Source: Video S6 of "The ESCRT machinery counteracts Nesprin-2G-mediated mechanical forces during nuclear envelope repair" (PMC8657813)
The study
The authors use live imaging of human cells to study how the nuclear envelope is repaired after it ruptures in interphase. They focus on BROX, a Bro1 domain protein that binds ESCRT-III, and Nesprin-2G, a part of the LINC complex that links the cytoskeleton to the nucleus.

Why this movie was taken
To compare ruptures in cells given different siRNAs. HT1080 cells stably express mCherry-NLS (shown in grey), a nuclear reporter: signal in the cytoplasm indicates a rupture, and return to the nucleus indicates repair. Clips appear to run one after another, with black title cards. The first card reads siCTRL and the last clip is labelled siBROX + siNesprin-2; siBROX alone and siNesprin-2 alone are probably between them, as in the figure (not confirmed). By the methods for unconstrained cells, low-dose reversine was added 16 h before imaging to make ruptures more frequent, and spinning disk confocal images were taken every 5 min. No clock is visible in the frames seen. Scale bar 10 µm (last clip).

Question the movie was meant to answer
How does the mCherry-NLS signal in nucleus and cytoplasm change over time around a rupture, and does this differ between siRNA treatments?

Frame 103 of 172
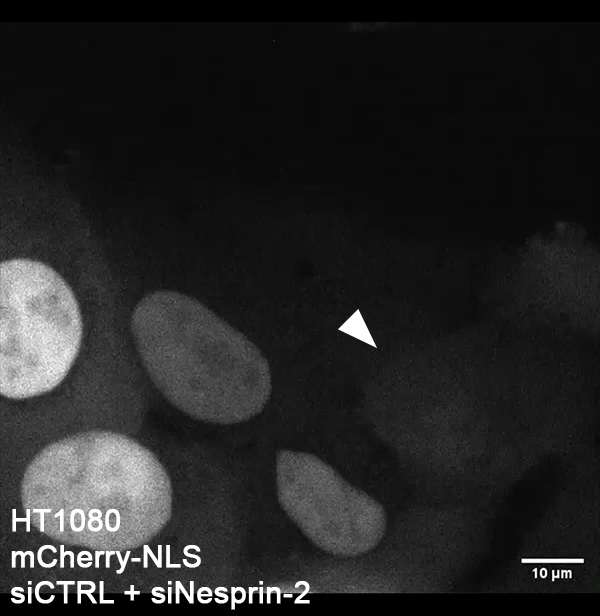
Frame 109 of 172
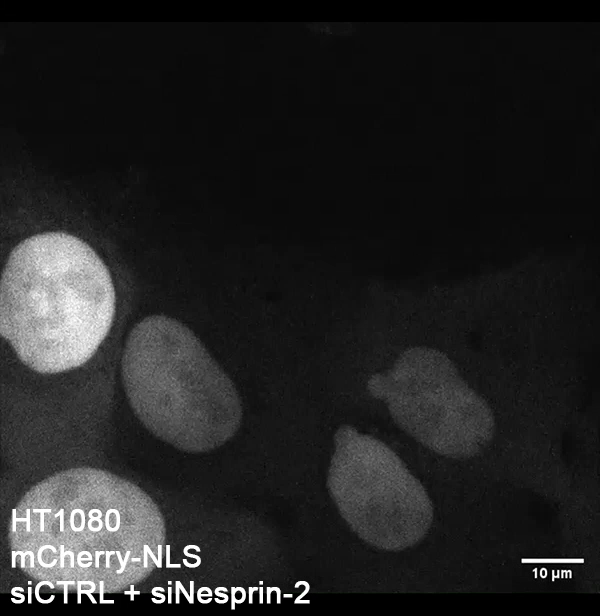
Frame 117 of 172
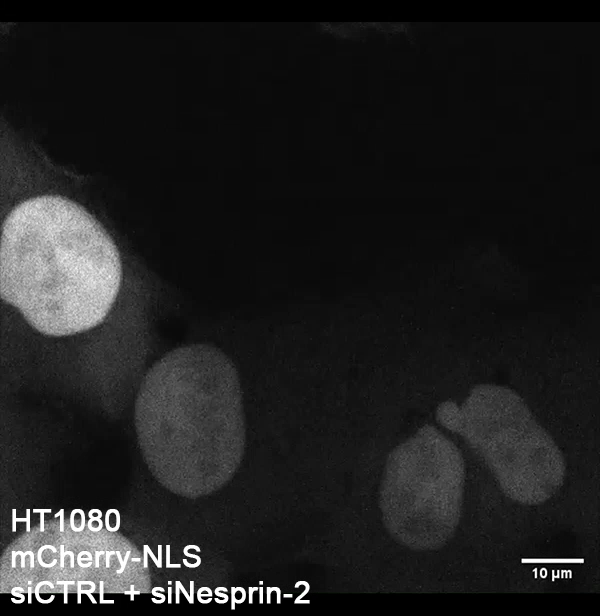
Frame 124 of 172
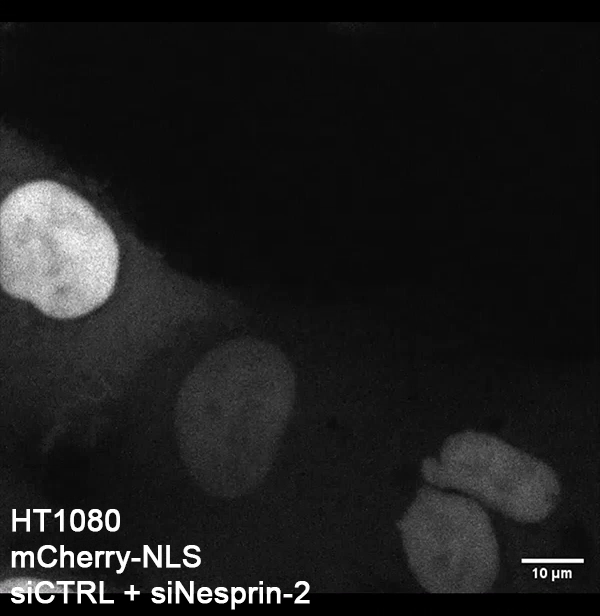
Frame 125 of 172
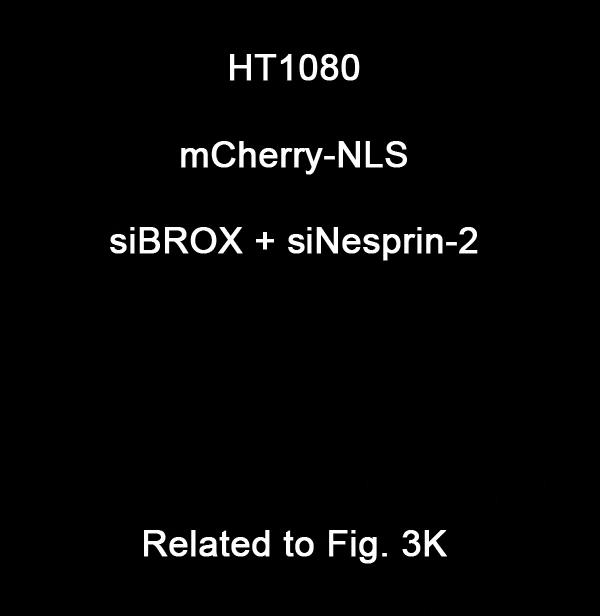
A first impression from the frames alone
Two adjacent nuclei that had each ruptured once re-rupture within the same 5-min interval. Both nuclei hold mCherry-NLS at frame 109 and have lost it by frame 110, while nearby nuclei stay sharp. Each had leaked alone earlier (frames 87 and 103). A dark border between the leaked cytoplasms suggests two cells. A shared mechanical event, such as a contraction or mutual compression, may have reopened both weak, recently repaired sites. Alternatives are chance, a physical link between the nuclei, or an undetected binucleate cell. Repair is normally treated as an autonomous event in each nucleus, so a coupled failure would be unexpected.

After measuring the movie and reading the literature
Two neighbouring nuclei leak in the same frame
In one clip, two neighbouring cell nuclei that had each burst and largely resealed once burst again within the same five minutes, but this is one pair in one clip and a chance overlap would be enough to explain it.

No test available here can show that the two ruptures were coupled: this is one pair, in one clip, and in only 1 of 4 leak moments did two nuclei fail together.

The observation itself is sound. In the siCTRL + siNesprin-2 clip, nuclei A and B lose mCherry-NLS between frames 109 and 110 while the larger nucleus C is unchanged (A 67.6 to 27.8, B 53.1 to 27.7, C 80.4 to 81.8). Cytoplasmic signal rises round both, so these are leaks, not a focus jump. Each had leaked alone before, A at 87 and B at 103, into different territories, and a dark seam divides the leaked signals at 110, which makes two cells likely. A had resealed almost fully, B only to about 70-75%.

Chance is adequate but not proven. Five onsets placed at random in 38 intervals put A and B together in 10% of draws and some pair together in 19%; a stricter test framed afterwards gives 3.3%. Nuclei with blebs are known to rupture repeatedly (PMC13761373), and repeated stochastic rupture is long documented (PMC4962089).

Some measurements favour a shared force: the gap closed from 10 to 4.4 um, B's bulge enlarged and both outlines grew 6-9% just before. Others oppose it: the nuclei lay 1-2 um apart for 40 min afterwards without leaking, with B's bulge and outline at times larger than before the rupture. These same data also weaken the idea that bulges predict rupture here, as does C, which leaked with a smooth outline. In mmc2, one of two adjacent bulged nuclei leaked and the other did not. No second simultaneous pair appeared in sampled frames of the 5 other movies opened, most of which could not have shown one.

A chromatin bridge between sisters is a specific rival, since reversine promotes bridges and the two nuclei match in size and brightness. At the first leaks, however, the bulges do not face each other. There is no DNA channel, so this is untested.

The paper does not report or plot it. Figure 3J-K gives cell percentages and mean recovery, and arrowheads mark only the 87 and 103 leaks. Supplementary text was searched but its Figure S3 page was not viewed. Literature searches returned no simultaneous neighbour rupture, which is weak evidence of absence.

Seen: two nuclei, each on its second rupture, lost signal in one interval. Untested: cause, site and coupling. Most likely a coincidence of rupture-prone nuclei, about 55%.

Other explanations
1) Shared local force at the colony edge, about 28%. For: converging nuclei, B bulge enlarging, small rise in both outlines, same interval. Against: tighter apposition at 91-95 and 116-124, larger B bulge and larger B outline later, all without rupture; A and B leaked separately at 87 and 103; C, about 40 um away, unaffected. No actin or force readout: untested.
2) Sisters tethered by a chromatin bridge, about 12%. For: the Methods say reversine causes bridges that predispose to rupture; similar size and brightness at 86 (7095 and 6739 px, mean 82 and 87); tips meet at 114-118. Against: at the first leaks the bulges do not face each other; nuclei moved 63 px apart without rupturing together; no bridge visible. No DNA channel and no recorded division: untested.
3) Binucleate or fused cell, about 4%. Against: separate territories at 87 and 103 and the dark seam.
4) Focus or display artefact, about 1%. Against: C unchanged, cytoplasm gains signal.

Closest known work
PMC13761373 (opened, passages), the nearest: blebs mostly precede rupture (also in HT1080) and the same nucleus ruptures repeatedly, 2.2 per bleb in wild-type MEFs. Same: bulged nuclei rupturing again. Left as new: only that two neighbours did so in the same interval, n = 1 pair.
PMC4962089 (opened, passages): repetitive, stochastic ruptures with an NLS reporter, incl. HT-1080 LMNA knockouts; repeat rupturers recover more slowly. No neighbour-coincidence test in the passages returned.
PMC12528419 (abstract; opened, but a keyword search for rupture and NLS found nothing): bridged daughter nuclei are under Sun1/2-Nesprin-2-dependent tension. Bears only on the bridge rival.
PMC6258172 (opened, keyword search): nothing useful returned.
PMC5527285 (not opened, abstract): actomyosin drives envelope rupture.
Searches 21, 34, 35, 39 returned no paper on simultaneous rupture in neighbouring cells; these match titles and abstracts only.

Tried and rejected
Focus loss or scaling (C flat, cytoplasm gain). Binucleate cell (territory maps; unlikely, not excluded without a membrane marker). Contact as sufficient cause (gap series). Bulge growth as trigger (B's bulge later is larger without rupture). Ordering the two leaks: both had collapsed at 110, so B's faster recovery may be earlier rupture or faster repair. Limits: the bulge measure is noisy; A's outline is contaminated at 112-117 and probably 104-106; gaps in those frames are approximate; the annulus cytoplasm index can include neighbours and background; the random-placement null ignores recovery time and clip selection. siBROX cell at frames 53-65 that loses nuclear signal appears to round up and divide, so was counted as mitosis.

